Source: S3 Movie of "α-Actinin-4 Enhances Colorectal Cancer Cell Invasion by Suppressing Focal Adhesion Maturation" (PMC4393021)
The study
The authors compare two closely related actin-crosslinking proteins, α-actinin-1 (ACTN1) and α-actinin-4 (ACTN4), in human colorectal cancer cells. They change the level of each and examine focal adhesions (the integrin-based structures linking the cell to its substrate), stress fibres and invasion.

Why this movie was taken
It is one of three matching movies, of cells expressing mCherry alone (control), ACTN1-mCherry or ACTN4-mCherry. This one is the ACTN4-mCherry cell. DLD-1 cells were co-transfected with GFP-vinculin, which marks focal adhesions, and re-plated on Matrigel-coated glass about 16 h before imaging. Only the GFP-vinculin signal is shown, in a single panel, by TIRF microscopy, which images the region close to the glass. The display appears inverted, so stronger signal is darker. One frame per minute; the printed clock is in h:min and runs from 00:00 to 01:40. No scale bar is visible in the frames seen.

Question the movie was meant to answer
How do vinculin-marked focal adhesions behave over time in a cell expressing extra ACTN4?

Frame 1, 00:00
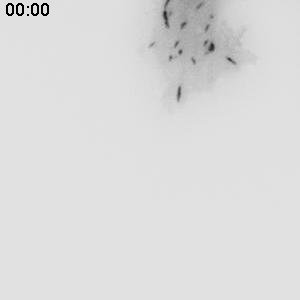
This DLD-1 cell grips the Matrigel through focal adhesions, clusters of integrins whose cytoplasmic side binds talin and vinculin and, through them, actin. From other work, some vinculin joins talin in young adhesions before load builds, and much more accumulates as those adhesions mature and traction rises (PMC8009661). Strong GFP-vinculin therefore usually marks a reinforced adhesion, but it is not a direct readout of tension. α-Actinins crosslink the actin bundles along which adhesions elongate, and extra α-actinin-1 can stabilise adhesions when tension is low (PMC3726642). The movie asks whether extra ACTN4 changes how adhesions form, grow, slide or dissolve. ACTN4-mCherry and actin are not shown, so their part must be inferred, and by comparison with the matching movies.

At the start, the cell already holds roughly a dozen and a half separate adhesions, as expected after about 16 h on the substrate. Small plaques are scattered beneath the cell body, while elongated ones sit nearer the margin, including one in a protrusion extending away from the body and another in a pointed lateral extension. Their long axes run roughly outward, probably along the pull of attached stress fibres. A long curved band along one flank may be fused adhesions at a contractile edge. The faint haze around them is mostly unbound cytosolic vinculin, and it reveals thin lamella reaching beyond the outermost adhesions. One frame cannot say which edge is advancing.

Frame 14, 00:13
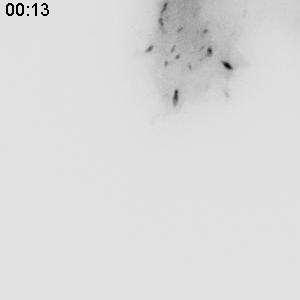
The cell is shifting vinculin and probably load toward its outermost adhesions while those beneath the body weaken. Over 13 minutes the adhesion in the pointed lateral extension thickens and gains GFP-vinculin progressively, becoming the strongest of all. The one in the protrusion broadens and the small one on the opposite flank enlarges. Meanwhile the large plaque under the body shrinks and several small interior adhesions fade, some nearly vanishing. Peripheral stress fibres probably pull harder on talin at the margin, recruiting vinculin, while inner sites lose tension and disassemble; ACTN4 crosslinking could support this, but one movie cannot show it.

Nearly all adhesions shift together by the same amount, so this looks like field drift, not sliding. Lamella beyond the lateral adhesion spreads briefly, then thins, so reinforcement continues without lasting advance there. A thin strand and a faint spot, perhaps a new adhesion, appear beside it at the end. The flank band now resolves into weaker separate segments, so it was probably closely packed adhesions rather than one fused structure.

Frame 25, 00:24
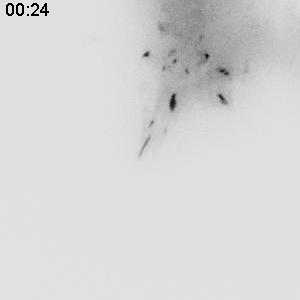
The cell is building a new front of adhesions while dismantling older ones, so its grip is moving outward. Past the broad protrusion adhesion it extends a narrow process. A faint vinculin spot appears far out on it at about 00:17, then lengthens within minutes into a thin streak, apparently mostly back toward the body, its far end nearly fixed once shared drift is allowed for. Such growth suggests assembly along an actin bundle under tension, where α-actinin crosslinking normally acts; ACTN4 is not shown. Two smaller adhesions form behind it.

The faint spot near the lateral adhesion was indeed a new adhesion: it steadily elongates and gains vinculin. Its strong neighbour loses more than a third of its vinculin and splits into pieces, so that reinforcement was temporary; load may have passed to the newcomer. On the flank the two kinds of site part ways: the curved band disperses almost completely, while the small separate adhesion keeps gaining vinculin and becomes one of the most concentrated in the cell. Each site is therefore set locally rather than by a general loss along that edge. The protrusion adhesion thickens too. Lamella spreads sideways, but the faint streaks there have not matured. The stronger haze could be closer membrane contact or a neighbouring cell.

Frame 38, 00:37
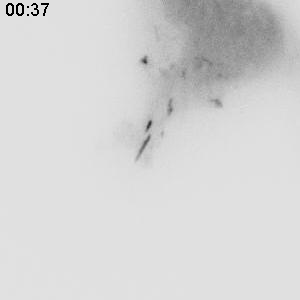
The cell is now concentrating its grip in the narrow front process while it dismantles the adhesions behind and to the side. The long distal streak thickens and gains GFP-vinculin, and the small adhesion behind it becomes the strongest in view, so tension has probably built along a shared actin bundle. Faint lamella spreads around this pair from about 00:28, and from about 00:34 a broader, faint sheet reaches out to one side of it. The once-dominant protrusion adhesion thins and fragments, and the interior sites fade. Because the front strengthens at the same time, bleaching or focus loss cannot explain these losses.

On the lateral side, lamella spreads briefly at about 00:26, then withdraws without leaving stable adhesions. The older lateral adhesion is nearly gone by 00:35. Its successor falls to about a third of its peak vinculin and shifts slightly inward, so any handover of load to it was short-lived. The hazy body mass pulls away from the flank, leaving one persistent adhesion there, probably through contraction and loss of anchorage, though a neighbouring cell's movement could contribute. ACTN4's role remains inferred.

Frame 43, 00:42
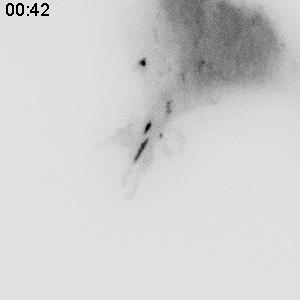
The cell now gives up its last lateral foothold and relies mainly on the front process and the single flank adhesion. The lateral adhesion, already reduced to about a third of its peak vinculin, holds that remainder until about 00:39, then disperses within roughly three minutes. It fades almost in place rather than sliding far inward, which points to disassembly, probably as its actin linkage lost tension. The margin there is left as a concave arc between body and front. The old protrusion adhesion breaks further into beads.

At the front, the adhesion pair persists, and the small spot beside it becomes more distinct. The faint lamella already spread to one side of the pair stays out and sharpens into pointed extensions. From about 00:39 another tongue pushes ahead of the distal streak, and by 00:42 a thin looped outline appears on the other side. This is probably actin-driven membrane exploration, and no clear new adhesion has formed in it yet. Signal and grain rise together at the end, so the late darkening of the body and surviving adhesions may be partly display scaling, which cannot explain the lateral loss.

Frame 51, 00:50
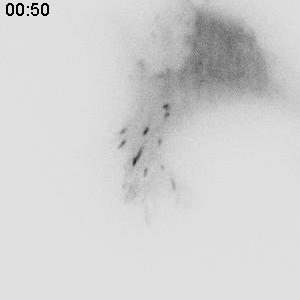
The cell turns its exploratory front into a spread array of young adhesions and gives up its flank anchor. The lamella that fanned out around the front pair does take hold: by 00:45 two vinculin spots appear on one side of the pair, with another near the distal streak. They strengthen and the side spots lengthen, probably as actin pulls on new integrin clusters. On the opposite side, a faint spot and a short streak become clear by about 00:49, aligned with that branch, and a thin process reaches farther out.

The flank adhesion loses vinculin gradually from about 00:42, then drops by more than half within a minute at about 00:47 and is only a smudge by 00:49, as the margin there draws back into a concave arc. It fades in place, so it disassembles rather than slides; whether its loss released the margin or followed falling tension is unclear. From about 00:48 the inner member of the front pair and the body-facing part of the distal streak also weaken, perhaps because load is now shared among more sites. The beaded remnants of the old protrusion adhesion regain some vinculin, so their decline was not final.

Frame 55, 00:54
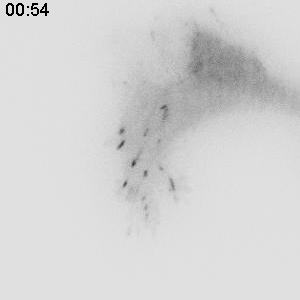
The cell now moves its front outward as a relay: young adhesions strengthen at the rim while those just behind them disassemble. The two side adhesions gain vinculin, and a barely visible spot near the tip becomes a distinct adhesion by 00:52 and keeps strengthening. By 00:53–00:54 a row of small spots forms along the thin process seen at 00:50, within spreading lamella, and the streak on the opposite branch thickens. The aligned spots probably mark integrin clusters engaging the same actin bundle.

Meanwhile the inner member of the front pair fades, and the distal streak loses vinculin from its body-facing end while its outer end stays strong. That streak is shortening by disassembly, not sliding, which fits load passing to newer sites.

The hazy body's far edge draws toward the front, leaving a thin strand, probably a retraction fibre. The front adhesions stay nearly fixed, so this is not field drift; contraction against them could pull the body forward, though a neighbouring cell's contribution remains possible.

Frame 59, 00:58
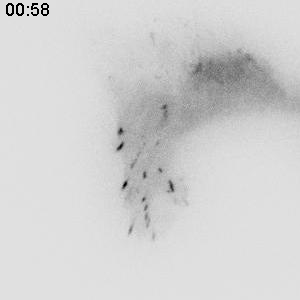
The cell carries its relay one step further: the rim adhesions mature while the distal streak that pioneered this front gives way. That streak's outer end, still strong at 00:54, loses about half of its GFP-vinculin by 00:57 and more by 00:58 without sliding inward, and the inner member of its old pair nearly disappears. The side adhesions, the one near the tip and those on the opposite branch all strengthen, the tip and branch ones about twofold. Body haze brightens by only about a tenth, so neither bleaching nor a general brightness change explains the contrast.

Farthest out, a trace becomes a distinct adhesion by 00:55–00:56 and lengthens mainly toward the body. The aligned spots gain vinculin, and another adhesion appears beyond them by about 00:57. Lamella spans the gap between the branches at 00:56, probably supported by these new anchors.

The hazy body's far corner collapses between 00:55 and 00:57, the strand disappears, and the far edge keeps drawing in. This suggests contraction after a trailing attachment released, although no vinculin-rich adhesion is seen letting go and a neighbouring cell remains possible. The remaining mass looks denser, but the whole cell brightens slightly then, so density adds little to that reading.

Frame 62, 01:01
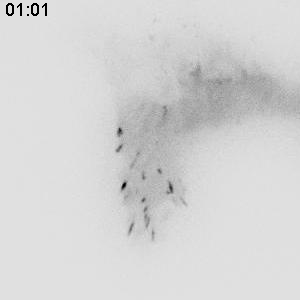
The cell's rear margin, if this hazy mass is part of it, is now drawing in toward the front while a few points still hold it. The dense rim seen at 00:58 retreats and thins minute by minute. By 01:01 its edge sags inward between two faint vinculin-bearing corners, the nearer of which stays almost in place. A margin under contraction, held at residual attachments, would make this shape. The loss of haze probably means that membrane has lifted out of the TIRF zone or cytoplasm has moved away, so the densification noted at 00:58 was brief.

At the front, turnover continues. The outermost adhesions lengthen and gain vinculin, and a faint trace beyond the strong adhesion on the opposite branch becomes a distinct streak by 01:00–01:01. Farther back, the pioneering streak thins and the old protrusion remnant loses vinculin. The two side adhesions, which formed together at about 00:45, now part: the one nearer the tip loses about a quarter of its vinculin while the one nearer the body keeps its own. Distance behind the front therefore does not alone decide which adhesion dissolves. The persistent sites barely move, again favouring turnover over sliding.

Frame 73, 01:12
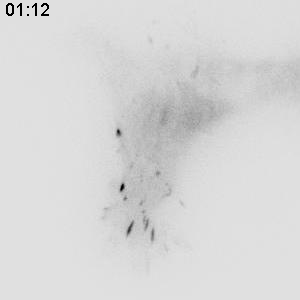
The cell now keeps its outermost tip and one side, and abandons the opposite branch. There, the strong adhesion starts breaking up by 01:03 and is a faint beaded arc by 01:12; the streak beyond it strengthens until about 01:05–01:06, then fades, so that branch was not stabilised. The side adhesion nearer the tip and the pioneering streak also disperse nearly in place, whereas its partner nearer the body stays among the strongest adhesions in the cell. Meanwhile, the tip adhesions stay put and the largest thickens, probably as actomyosin tension reinforces it. By 01:10–01:12, faint processes reach ahead and sideways, with weak vinculin spots that may be new adhesions.

The hazy band thins at its middle from about 01:06, leaving a tapered wedge attached to the front and a separate, fading mass. This strengthens the neighbouring-cell alternative and makes my earlier reading of it as one rear margin less secure, although a connecting neck lifting beyond TIRF reach would look similar. The near corner's vinculin patch persists through this, fading only at the end.

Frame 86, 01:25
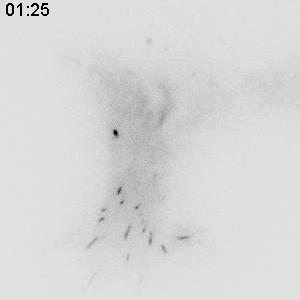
The cell turns its single tip into a fan of new adhesions, and the weak spots seen at 01:12 were indeed new adhesions. By 01:16 a pair of spots on one side is distinct; a streak ahead of it then lengthens, with a fainter one beyond by 01:21–01:23. On the other side, a trace becomes a strong sideways streak by 01:25. Their spread orientations suggest actin bundles pulling in several directions, so the front may be broadening rather than committing to one path.

The earlier tip adhesions thin, and the strong one just behind them loses much of its vinculin after about 01:21. The rearmost strong adhesion, the side one dating from about 00:45, persists, so neither bleaching nor age alone explains the losses.

The tapered wedge withdraws between 01:16 and 01:21, but the rear does not simply shorten. Over the same minutes the haze behind the rearmost strong adhesion nearly doubles, and from about 01:18 to 01:23 a narrow arm extends rearward before it thins, giving the columnar body a forked rear. Cytoplasm probably shifts from the wedge into this column, or membrane there settles closer to the glass. The distant mass fades separately, again favouring a neighbouring cell.

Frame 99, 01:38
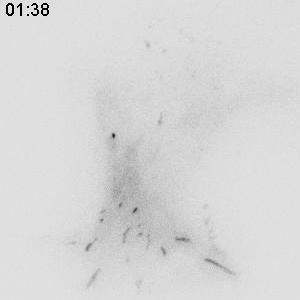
The cell commits its grip to the broadened front and then draws its body toward it. Past the sideways streak, lamella spreads by 01:27–01:29. A faint vinculin trace appears at its far edge by 01:29, then grows mainly back toward the body into one of the longest adhesions yet, its outer end almost fixed. This repeats the assembly seen at the earlier tips, probably along a tensed actin bundle, where ACTN4 could act. Weak spots line the same lamella's margin. On the opposite side the two outer streaks strengthen, while most central adhesions fade. The sideways streak gains vinculin until about 01:32, then weakens as the longer adhesion beyond it matures.

At the rear, the narrow arm's outer part disappears by 01:27. Its base resolves into a vinculin streak, supporting the residual attachment suggested earlier. Haze in the rear of the column keeps building until about 01:31, then recedes quickly after 01:32, leaving that streak isolated but barely moved, perhaps held by a retraction fibre. The rearmost side adhesion, formed at about 00:45, shrinks yet persists. The rear therefore withdraws before all its adhesions dissolve, probably through contraction against the front, though some membrane may simply have lifted beyond TIRF reach.

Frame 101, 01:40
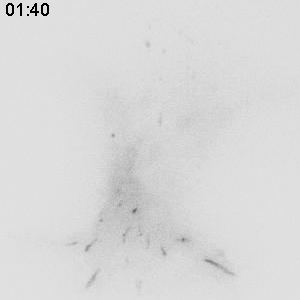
The cell lets go of its rearmost side anchor while holding on at the front's outer edge. This adhesion, present since about 00:45 and still there after the body withdrew, loses most of its GFP-vinculin in two minutes without moving, so it disassembles rather than being dragged in, probably as its actin linkage loses tension. The isolated rear streak fades too.

At the front, the sideways streak shrinks to a central spot with faint ends, and the weak spots along the neighbouring lamella's margin vanish without maturing. The long adhesion beyond keeps its position and most of its vinculin, and the outermost small streak on the opposite side becomes slightly clearer. The whole image dims somewhat, so only the larger losses are secure.

The movie therefore ends with turnover still running: in this ACTN4-expressing cell, adhesions elongate at the advancing edge and mostly dissolve in place behind it, some within minutes and some after almost an hour. The single control and ACTN1-expressing cells in the matching movies also build adhesions in new protrusions and lose older ones, so turnover itself is not peculiar to extra ACTN4.

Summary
Focal adhesions link actin to the substrate through integrins, and strong GFP-vinculin usually marks reinforced ones, though it does not measure tension. This cell moves by continually replacing its grip. At 00:00 more than a dozen adhesions lie beneath the body and margin. By 00:13 most interior sites weaken while peripheral ones gain vinculin. From about 00:17 a narrow process builds a long distal adhesion, which strengthens to 00:37 as the older protrusion and lateral sites decline; the lateral side lets go by 00:42 and the flank by 00:49. Between 00:45 and 01:01 new adhesions form farther out while many behind disperse. One branch fails by 01:12, and the remaining tip broadens into a fan by 01:25. Body haze first spreads rearward in the column behind this front, to about 01:31, then recedes quickly from its rear attachments. By 01:40 the front carries a long new adhesion while the rear sites fade. Actomyosin probably supplies the tension and actin assembly the protrusion, but neither is shown. The hazy mass to one side may partly belong to a neighbouring cell.

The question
In this ACTN4-expressing cell, adhesions are dynamic: they appear at the advancing edge, often elongate toward the body, gain vinculin, then mostly dissolve nearly in place. Many last tens of minutes: the second lateral adhesion from about 00:13 to 00:42, the opposite-branch adhesion from about 00:49 to 01:12. One side adhesion lasts from about 00:45 to the end, and some spots never mature. The movie therefore answers clearly, for one cell, how adhesions behave, best shown at 00:17–00:37, 00:45–01:01 and 01:27–01:40. It answers only partly whether extra ACTN4 matters. The control and ACTN1 cells also form adhesions in new protrusions and lose older ones. Adhesion areas at half-maximum are similar in the three movies, and tracked adhesions in the ACTN4 cell are not shorter-lived. Contrast and crowding differ and each condition is one cell, so a real difference could be missed; many measured cells are needed.

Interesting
First, several new adhesions lengthen toward the body while their outer ends stay almost fixed (about 00:17–00:24 and 01:29–01:38). They may assemble along actin bundles; in U2OS cells such growth kept its rate when tension fell by 75% (PMC3726642), so the bundle may matter more than the load. I am fairly sure of the growth, unsure of the mechanism. Imaging actin and ACTN4 together, and expressing an actin-binding-deficient ACTN4, would test it.

Second, adhesions behind often weaken as new ones ahead strengthen (00:50–00:58), but not always: of two side adhesions formed together at about 00:45, the one nearer the tip dissolves by about 01:10 and the one nearer the body survives until nearly 01:40. Load may pass forward, or local disassembly signals may act independently. The timing is clear, causation uncertain. A vinculin tension sensor, with laser cutting of the new adhesion's actin bundle, would show whether the older site regains load.

Third, vinculin remains at a rear streak after the body haze recedes (01:32–01:38), and faint spots remain far behind at 01:40. Retraction fibres or shed membrane could hold them, or cell membrane could have lifted beyond TIRF reach. I am moderately sure they persist, unsure why. A membrane marker with combined TIRF and confocal imaging would distinguish these.

